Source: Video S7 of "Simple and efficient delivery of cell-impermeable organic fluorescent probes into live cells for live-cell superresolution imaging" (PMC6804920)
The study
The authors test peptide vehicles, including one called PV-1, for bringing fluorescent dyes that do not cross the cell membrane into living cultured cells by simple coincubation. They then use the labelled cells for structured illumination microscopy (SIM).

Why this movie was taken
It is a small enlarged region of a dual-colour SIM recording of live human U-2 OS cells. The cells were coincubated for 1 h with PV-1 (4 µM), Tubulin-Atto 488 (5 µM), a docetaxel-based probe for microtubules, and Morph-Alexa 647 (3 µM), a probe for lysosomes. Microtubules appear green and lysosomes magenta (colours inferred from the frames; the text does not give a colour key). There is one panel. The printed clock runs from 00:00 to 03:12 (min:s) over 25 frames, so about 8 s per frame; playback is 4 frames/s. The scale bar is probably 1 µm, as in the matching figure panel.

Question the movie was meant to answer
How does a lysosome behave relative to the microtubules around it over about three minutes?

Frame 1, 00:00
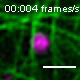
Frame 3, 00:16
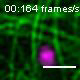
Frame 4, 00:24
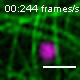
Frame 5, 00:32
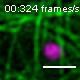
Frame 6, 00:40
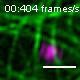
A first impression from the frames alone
Sawtooth movement: quick steps away from the crossing filaments, slow returns at about the same rate both times. Two excursions have the same asymmetric form. The lysosome moves away in one or two frame intervals (about 0.3-0.4 µm between frames 2 and 3, and about 0.4 µm between frames 9 and 11, if the bar is 1 µm). It then returns over many frames: about 0.4 µm from frame 3 to 9 (48 s), and about 0.5 µm from frame 18 to 25 (56 s). Both returns average roughly 0.009 µm/s, although the first is steppier, and a long pause precedes the second. Simple caged jiggling has no reason to be fast one way and slow the other. Established knowledge: motor runs are typically much faster than the returns. Inference: brief motor pulls in one direction may alternate with slow recoil of a viscoelastic tether, or with drag by an unlabelled moving structure such as actin or ER. The notes describe each step but not this shared asymmetry. With only two cycles, chance is a serious alternative.

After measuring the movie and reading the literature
A caged lysosome's "sawtooth" is partly projection
One lysosome hemmed in by microtubules twice jumped away from a bundle of crossing filaments and came back more slowly along that direction, but one of its two returns contains a jump as long as the outward ones and neither return slows down like an elastic recoil, so a repeated fast-pull, slow-recoil cycle is not shown.

First, what speaks against any mechanism here: the decisive tests (faster imaging, motor inhibition, labelled actin or ER) cannot be run on this recording, and everything rests on two excursions of one lysosome.

The lysosome, about half a micrometre wide, sits between two roughly parallel microtubules and below a crossing bundle. The first reader's one-dimensional measurement holds. Outward steps along the corridor are 357 nm in one interval and 159 plus 296 nm in two; the returns average 0.0106 and 0.0108 µm/s. Drift is small and the paused lysosome moves only about 19-30 nm per frame.

The shared sawtooth does not hold. In two dimensions the first return includes a 327 nm displacement in a single interval, against 297-409 nm outward. Much of it is sideways, so projection hid it. Only one of two returns is gradual. Neither slows as a relaxing tether should: mean steps rise from 51 to 118 nm and from 76 to 98 nm between halves. This is the strongest evidence against elastic recoil.

I read the track as intermittent caged motion with a left and a right position. Their separation is larger than box diffusion gives (p 0.02, chosen afterwards). But only one of three sideways jumps goes directly from near one microtubule to near the other; two end about mid-corridor. Attachment and switching are therefore inferred, and the reading is about 55% likely. It does not explain the second return, when crossing filaments also moved up and a curved microtubule appeared. The lysosome began moving first and the correlations are weak, so carriage by filaments is unresolved.

How unusual is the asymmetry? Skew is rare under Gaussian-type nulls (p 0.004-0.01) but not under heavy-tailed ones (about 0.2), and three of nine tracks, including this one, reach its main-axis skew. Yet it is the only one of nine with two out-and-return events. That count favours the first reader, and one lysosome cannot settle it.

At 8 s per frame, a run near the published 0.6 µm/s would finish in under a second, so run speeds are unmeasured.

Fig. 4g and the text call this a lysosome trapped within the microtubule network, with no track plotted in what I read. Pausing, switching and reversing of endolysosomes at tight microtubule crossings is known. What is left as new is two excursions without a mechanism.

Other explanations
1) Motor pull then slow viscoelastic recoil (first reader): about 6%. For: larger outward steps along the axis; equal average return rates; 2 events in this lysosome versus 0-1 in 8 others. Against: 327 nm single-interval step inside the first return; both returns speed up rather than slow down; a 56 s pause at the far position precedes the second.
2) Asymmetry by chance in intermittent motion (overlaps the best explanation): about 60%. For: heavy-tailed null p 0.20-0.22; 3 of 9 S5 tracks, target included, have main-axis |skew| >= 1.31 and the target is fifth of 9 on best axis. Against: Gaussian, box and sign-flip p 0.004-0.01; target unique for two events.
3) Second return carried or permitted by moving filaments or an unlabelled structure: about 40% for that segment. For: lower crossing-filament peaks move from y 38-40 (f18) to 28-31 (f23) in two fixed windows; a curved microtubule appears from f19. Against: edge correlation only 0.27-0.49; whole-patch correlations 0.12-0.28; lysosome starts up at f18-20, before the filament; occlusion.
4) Slow active return by the opposite motor or actin: not distinguishable, about 20% for the second return; accelerating returns fit it as well as rival 3.
5) Drift, splicing: <3%.
Sampling applies to all: at published runs near 0.6 µm/s a 0.4 µm step takes under 1 s, so 8 s frames give displacement per interval, not run speed.

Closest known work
Nearest: PMC5482975 (opened in part). Endolysosomes pass, pause, switch or reverse at microtubule intersections (it cites Balint 2013, not opened) and pause when their size is comparable to the spacing. Same: endolysosome in a tight microtubule cage with pauses and possible switching. Different: correlative super-resolution with z. Left as new: only two out-and-return excursions in one lysosome, without a mechanism.
PMC3908945 (opened in part): lysosomes mix diffusion and runs, median +0.67 and -0.56 µm/s. Different: 0.3 s frames, no cage.
PMC12937800 (opened in part): run-and-pause, with motors engaged against viscoelastic structures in pauses. Different: no asymmetric return.
PMC13015778 (opened in part): cargo co-migrating with moving microtubules; a proposed model relevant to the second return.
PMC10662051 (abstract only): opposing motors alone give runs, pauses and reversals.

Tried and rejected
Drift and duplicate frames rejected. Scale-bar overlap: bar pixels masked, and the low positions are also visible in S5 without the bar. First S5 tracking took in noise; replaced, and tracks then inspected every second frame with no evident identity switch in the thumbnails. Registration crashed, rerun. Filament search with a cutoff tied to the lysosome could create a false link; repeated with fixed windows. My first wording, that the lysosome crosses from microtubule to microtubule in three jumps, failed the gap test (1 of 3 direct) and was withdrawn.

